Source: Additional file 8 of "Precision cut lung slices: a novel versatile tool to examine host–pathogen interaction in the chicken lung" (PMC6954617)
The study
The authors cut thin living slices of lung from chickens several weeks old, keep them in culture, and test how they can be used to study cells, inflammation and infection outside the bird.

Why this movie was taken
It is part of the live imaging of resident phagocytes with foreign material. The 500 µm slice comes from a CSF1R-mApple transgenic chicken: mApple (red) marks mononuclear phagocytes, high in the macrophage lineage and low in granulocytes. At 3 days after slicing it was incubated with avian pathogenic E. coli strain O1 expressing eGFP (green; 5 × 10^9 CFU/mL stated). The paper places the view in parabronchial tissue. Single panel, cropped to a region of interest; widefield live-cell microscope, ×10 objective, 37 °C. Stated timing is one image per minute for 1 h; the file has about 95 distinct frames, so the exact time per frame is unsure. No clock or scale bar is visible in the first and last frames; time since bacteria were added is not given.

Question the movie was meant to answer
What do the red cells and the green bacteria do in the slice, and how do they behave relative to each other?

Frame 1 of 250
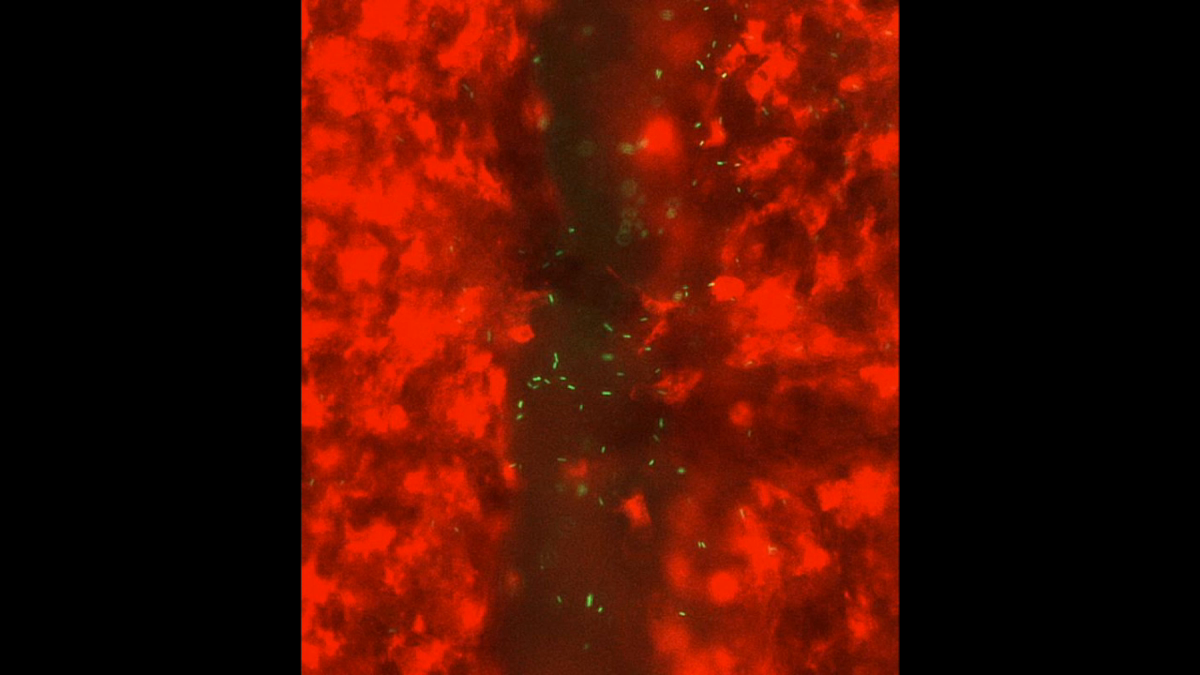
The parabronchus is the gas-exchange unit of the bird lung: air flows through its central lumen into surrounding atria and air capillaries. Birds keep few free macrophages in the airways, so defence relies heavily on phagocytes lodged in the parabronchial wall close to the epithelium [PMC6389226]. Here CSF1R-mApple marks these mononuclear phagocytes, and the slice, cut off from blood supply, cannot recruit new ones from the circulation. The experiment asks whether those already present find, bind and engulf eGFP-expressing *E. coli*.

Three days after slicing, the phagocytes still express abundant reporter. They form dense networks on both sides of a phagocyte-poor channel, probably an airspace or a gap between tissue regions. Within the networks, widefield blur merges neighbours, but along the margin individual cells stand out: some are compact and rounded, others angular or branched, with thin processes reaching into the channel, a shape suited to sampling their surroundings.

The bacteria are mostly single rods or small groups. They crowd the channel and its edge, but at least as many lie over the tissue on one side, while the brighter, denser tissue opposite shows few. Several lie against or over phagocytes: one at the edge of a rounded cell, one at the tip of a process on the opposite margin, and one across the body of a compact cell deeper in the tissue. Without depth information, this could be attachment, uptake or simple overlap; only joint movement or later separation can begin to tell these apart.

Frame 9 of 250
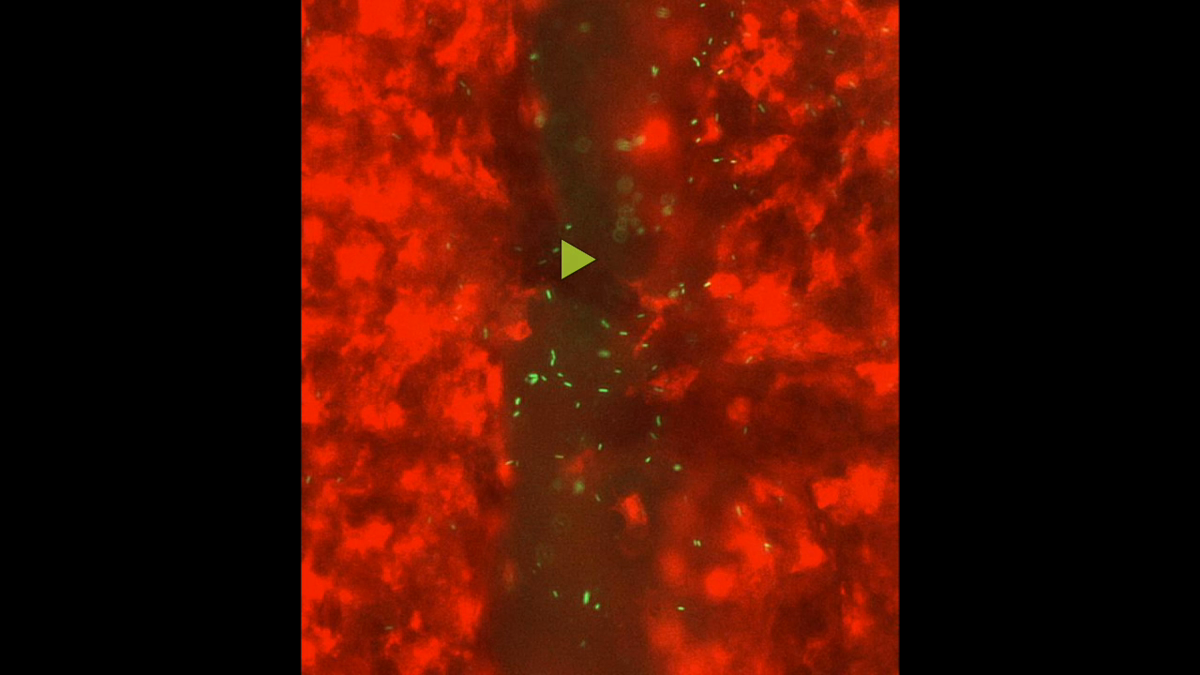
The phagocytes are remodelling their surfaces while most bacteria stay put. A branched cell at the channel margin, marked by the authors' arrowhead, holds a long thin process out into the channel in one exposure and has only a short, forked stub in the next, while its body stays anchored. If exposures are a minute apart as stated, the retraction took a minute or less. Such shortening probably reflects actin disassembly and myosin pulling, as in probing macrophages elsewhere, though part of the process could have left the focal plane. No bacterium is clearly drawn in with it.

Most rods keep their spacing, so they are probably attached to tissue or debris; freely swimming *E. coli* would be reshuffled between images. The rod beside the rounded phagocyte stays at its edge, which fits attachment but does not show uptake. By contrast, a few neighbouring rods near the opposite margin draw together into a compact cluster. Adhesion between bacteria, or gathering by a dim or unlabelled cell, could explain this; no mApple-bright cell is clearly seen collecting them.

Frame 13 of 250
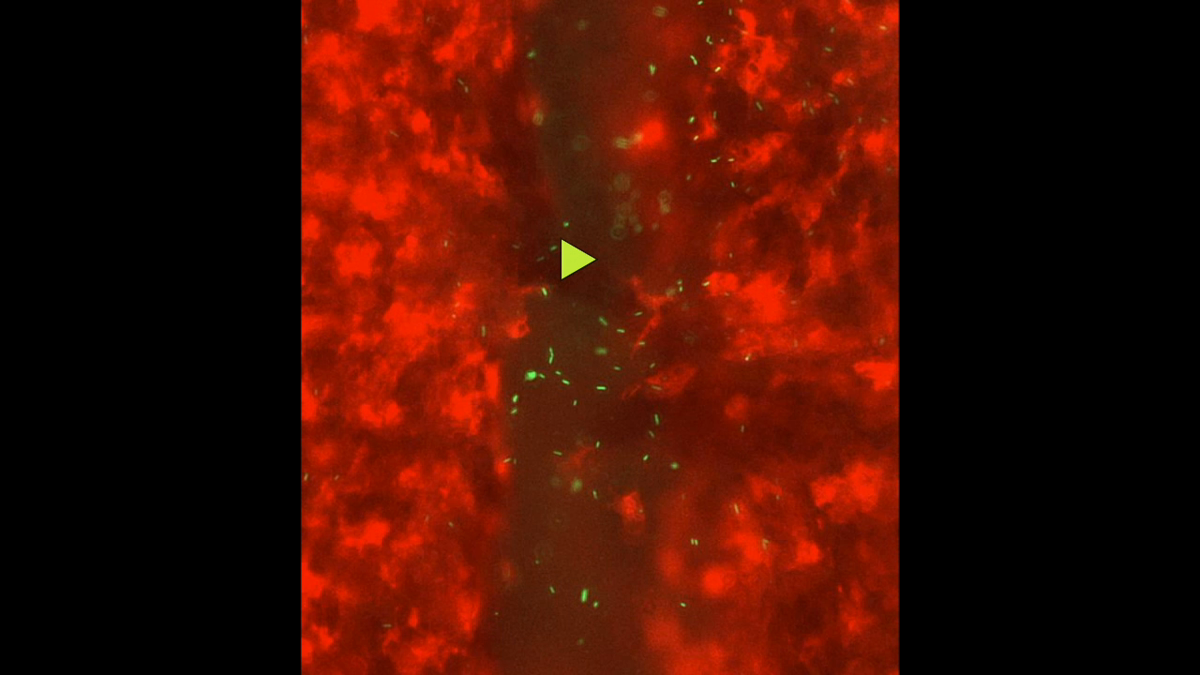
The resident phagocytes keep reshaping their edges from fixed positions, which looks like local probing rather than migration. The branched cell at the channel margin keeps its body and long lower process in place, while its short forked stub becomes a narrower process pointing along the channel. This suggests that the earlier retraction was one part of a cycle of withdrawal and renewed protrusion, probably driven by local actin assembly and disassembly.

The rounded phagocyte beside the rod loses its smooth dome shape, and its irregular edge now reaches along the bacterium. This could be an early attempt to wrap it, but the rod remains distinct at the cell's border, so uptake is not shown; a slight focus change could also contribute.

Most other rods hold their spacing, supporting attachment. The bacterial cluster near the opposite margin tightens into a denser clump, still without a visible mApple-bright cell around it, so bacterial adhesion and gathering by an unlabelled cell both remain possible.

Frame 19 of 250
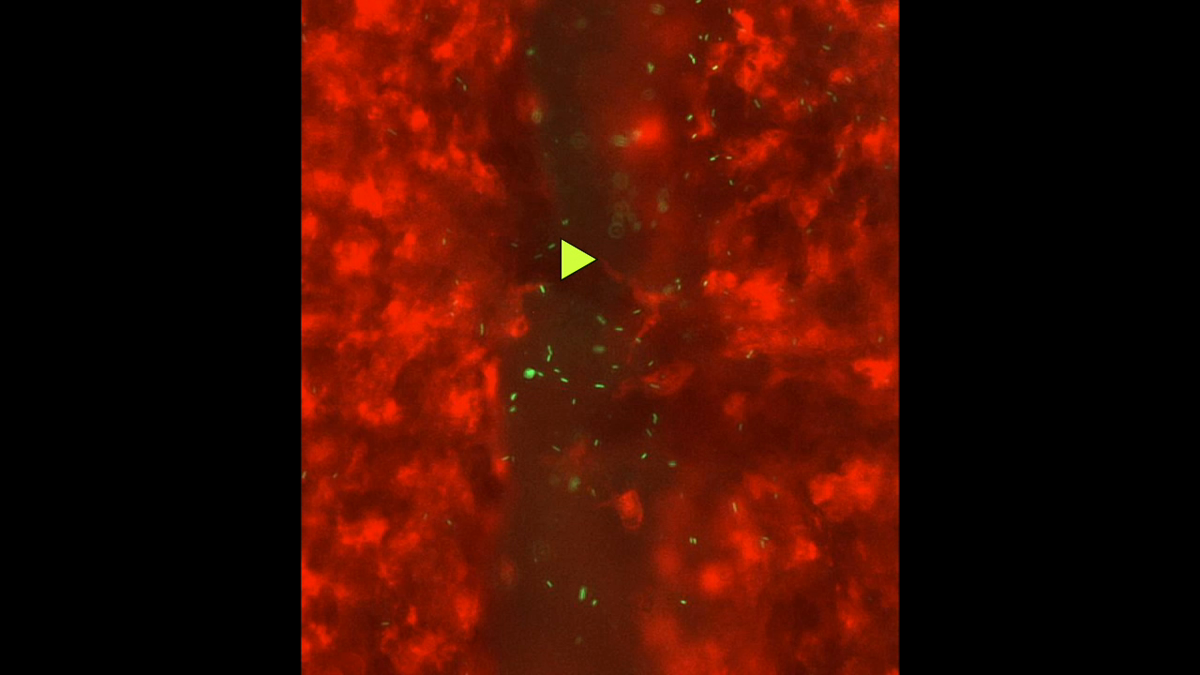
The branched phagocyte at the channel margin has entered a new protrusive phase. Between one exposure and the next its short upper process is replaced by a long, thin extension reaching diagonally into the channel, while the body and lower process stay anchored. This strengthens the idea of repeated withdrawal and probing, probably driven by renewed actin assembly, although part of the process could have re-entered focus. Its tip meets no obvious bacterium, so a directed response to *E. coli* is not shown.

A second phagocyte, lower in the channel, also changes shape: its blocky body lengthens around a dim hollow and sends a fine process toward a nearby rod. The hollow could be a vacuole or a membrane fold; it contains no clear eGFP signal.

The rod at the rounded phagocyte's edge now lies slightly closer and at a new angle, which fits tethering or handling, but it remains visible at the border. The bacterial clump rounds up further, still without a visible mApple-bright cell around it.

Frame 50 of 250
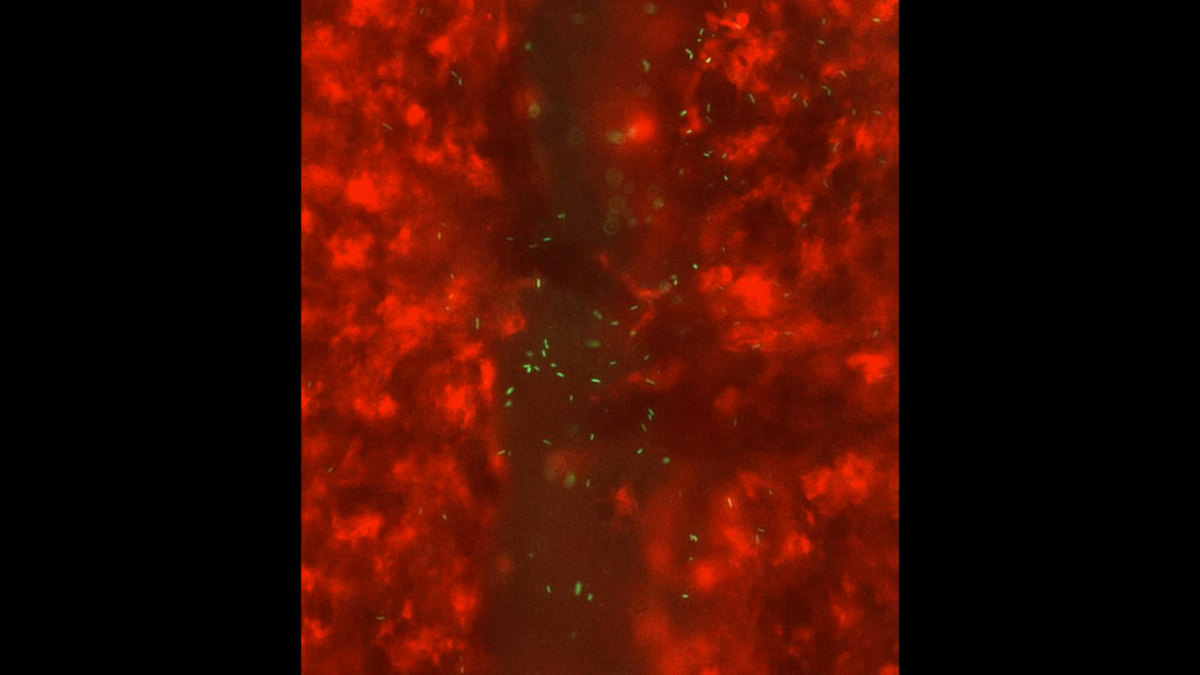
The resident phagocytes keep cycling their protrusions, and the best early candidate for uptake gets away. The rod at the edge of the rounded phagocyte, whose border had seemed to reach along it, swings through several angles, then leaves the cell and comes to rest in the neighbouring gap about two body lengths off. Its contact was therefore a loose tether rather than early engulfment; bacterial motility, fluid or pushing by the cell could have freed it.

The branched cell at the channel margin holds its diagonal process for much of the interval. Its tip then thickens and branches, and finally becomes a shorter, stouter end while the body stays anchored, probably by local actin remodelling. Lower in the channel, another phagocyte draws in its fine process and becomes compact and irregular. A spindle-shaped phagocyte between these two loses its clear outline, by thinning or leaving focus, yet the rod over it keeps its place, so that association could be mere overlap.

The bacterial clump near the opposite margin opens into two or three separate rods, so it was not a stable aggregate or a completed uptake; loose adhesion, or defocus that merged them, fits better. Lower in the channel, one long rod bends in the middle and resolves into two shorter rods end to end, probably an *E. coli* dividing.

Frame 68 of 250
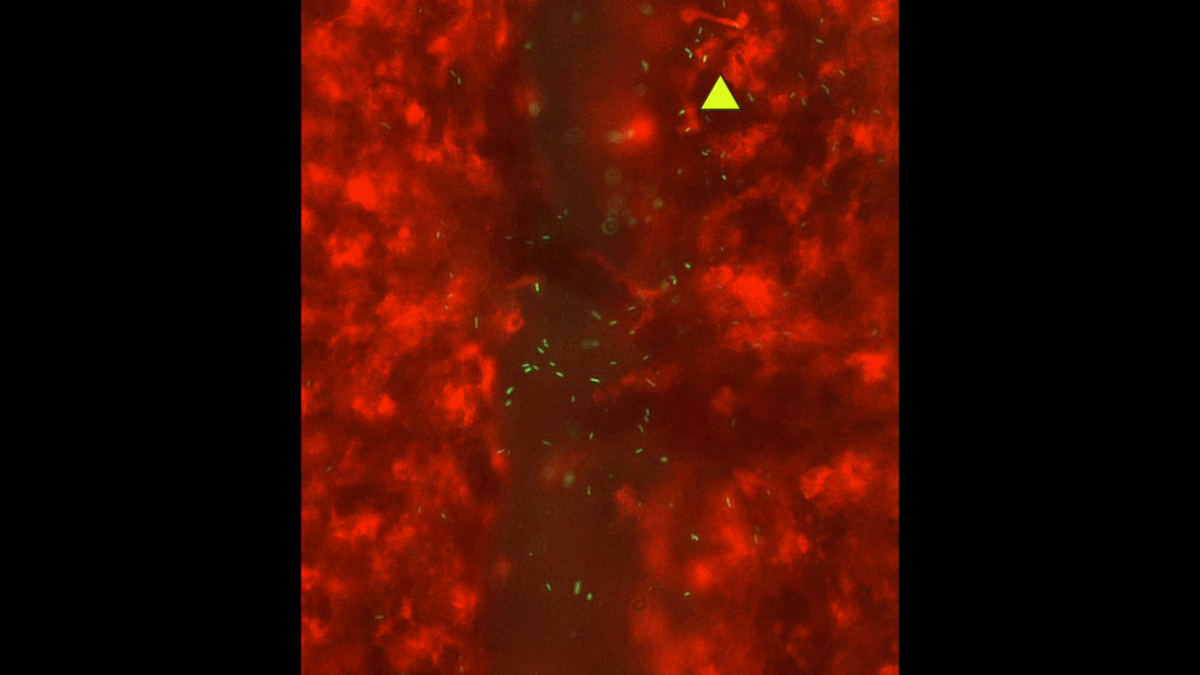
A resident phagocyte within the tissue near the new arrowhead stretches out. It starts with a short, ruffled process already pointing toward the channel and roughly doubles it over three exposures, ending dumbbell-shaped with a thickened far end some seven or eight bacterial lengths from the body. This is probably actin-driven protrusion; the swollen tip could be a leading lobe that pulls the body after it, but the cell body has not moved. One rod lies across that body and neither shifts with the new process nor disappears, so it may be inside, attached or only overlapping. Several rods below the process also keep their places, so neither capture nor steering by bacteria is shown.

The branched cell at the channel margin re-extends its diagonal process, longer and thinner, from the same anchored body. On the opposite margin, the process touching a rod becomes clearer; the rod stays visible at its tip, so this is contact or overlap rather than uptake.

The spindle-shaped phagocyte I described as losing its outline is sharp again, so that change was reversible reshaping or defocus. The rod freed from the rounded phagocyte hops toward the branched cell and back. One rod slips from the loose group and moves off up the channel, and in the upper channel a two-lobed rod parts into two bodies, probably daughters of a division.

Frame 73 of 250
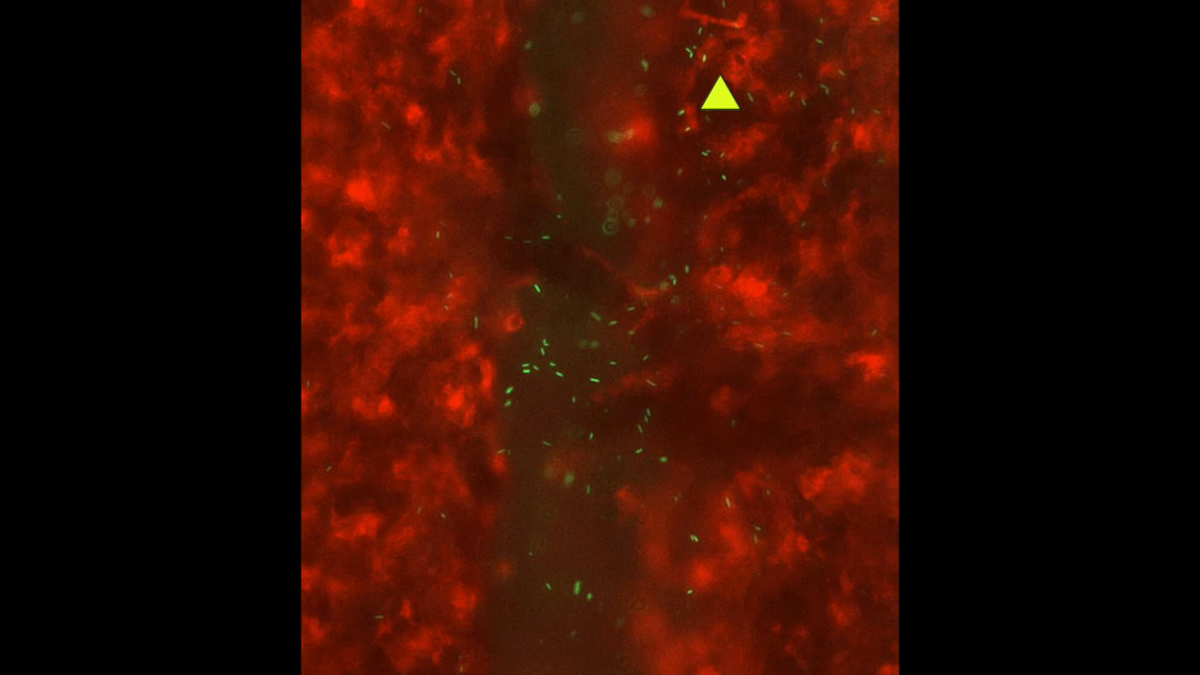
The stretched phagocyte near the arrowhead holds its length but slims: its curved, dumbbell-shaped profile straightens into a thin strand with smaller end swellings. That would fit a process pulled taut between two anchored ends, probably by actomyosin tension, although part of the cell may have left focus. Neither end has clearly advanced, so translocation is still not shown. mApple signal drops across the whole tissue in the same step, which points to illumination or bleaching rather than cells switching off the reporter, and may exaggerate the thinning.

On the opposite margin, the rod at the tip of a phagocyte process pivots but stays there, while the process itself becomes fainter. This fits a rod tethered at one point, turned by the cell, fluid or its own motility; it remains distinct, so uptake is not supported. Rods in the nearby loose group also swivel without dispersing, and two now lie parallel, so pivoting does not require a visible phagocyte. In the upper channel, one of the two bodies that had just parted moves about two lengths up the channel while the other stays, which fits a daughter cell released from an anchored sister. The branched cell keeps its long process extended.

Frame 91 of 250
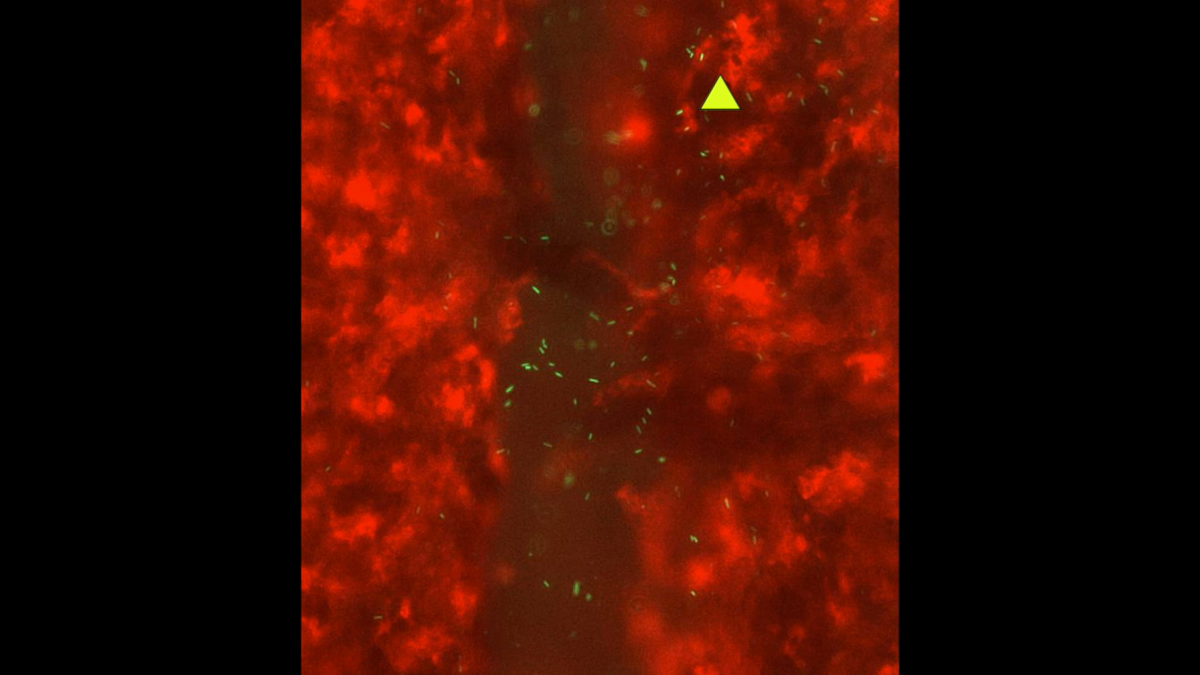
The stretched phagocyte near the arrowhead gives up its extension. Its thin strand shortens early from the channel-side end, and by the later part of the interval it has gathered into a bright, compact mass at the end deeper in the tissue. This fits release of the outer end followed by actomyosin-driven recoil. The rods beneath keep their places, so none was visibly hauled in.

On the opposite margin, the ring-shaped phagocyte spreads upward until it appears continuous with the process touching the rod. They may be one cell, partly out of focus before, or two overlapping cells. Its hollow could be a membrane ruffle or a vacuole, and small bright spots appear inside, but no rod is seen entering. The rod pivots slightly at the process tip yet stays distinct, so contact is more persistent but uptake is still unproven.

mApple brightens again tissue-wide, so the earlier dip was illumination or exposure, not bleaching.

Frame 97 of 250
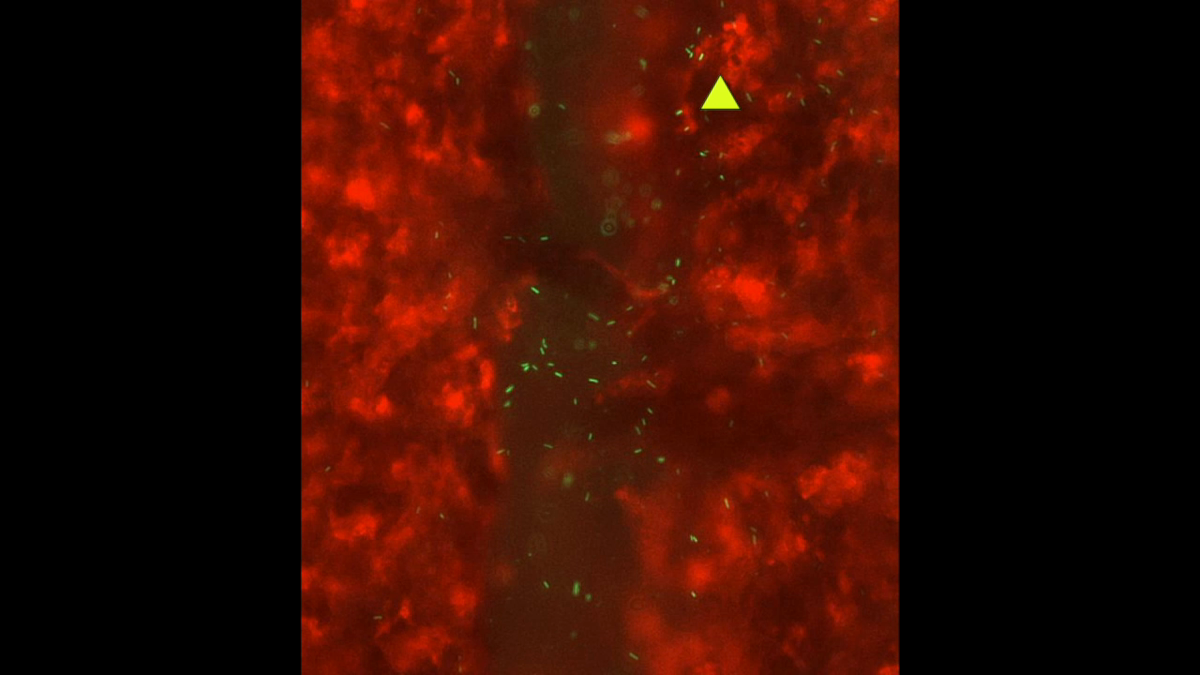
The phagocyte near the arrowhead does not stay gathered after its recoil. Its compact mass opens into several small lobes around dark gaps, which fits renewed ruffling or protrusion from the same site, though a neighbouring cell may contribute. mApple dims again tissue-wide, so faint edges are easier to lose and internal gaps easier to see.

On the opposite margin, the ring-shaped phagocyte becomes narrower and more ragged, with a smaller, sharper loop at its top. Its link to the process near the rod is now hard to trace, weakening the single-cell reading. The rod keeps its place and angle, so its anchorage probably does not depend on that cell's shape, and it has not been engulfed.

Most other bacteria hold position, but a rod beside the branched cell shifts slightly away, and isolated rods appear in the upper and lower channel. They probably drifted or swam into focus, suggesting a small mobile population among the tethered majority.

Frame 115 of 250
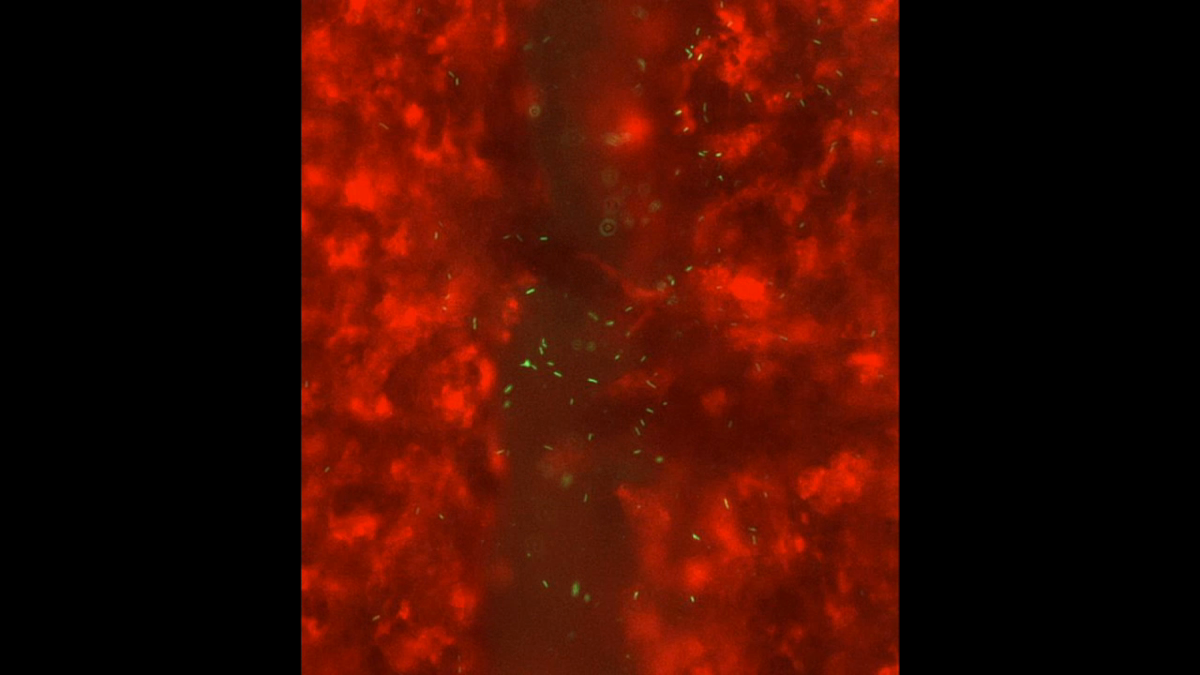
The resident phagocytes keep remodelling in place, while loosely held bacteria are rearranged without being clearly engulfed. On the opposite margin, the ring-shaped cell opens into a cleaner loop, then closes into a compact mass, as a transient ruffle or vacuole might. The rod beside it swings to a new angle early on but stays outside, so contact still has not become uptake. Just below, a phagocyte cluster curves around a dark hollow containing no clear rod.

The phagocyte that the now-faded arrowhead marked puts out a brief, fine process and withdraws it, staying lobed. The rod lying over its body turns by more than 50 degrees in the last step without leaving its place, so it is loose enough to rotate, whether on the cell, beneath it or inside.

Near the branched cell, whose long process persists, the rod that had earlier left the rounded phagocyte jumps one or two body lengths back toward that bright cluster. A visible process does not pull it, so swimming, flow or an unlabelled contact could explain it. One rod also advances stepwise up the lower channel margin, by motility, flow or carriage on a dim cell. The loose group of rods draws together again, supporting reversible adhesion or handling by an unseen cell.

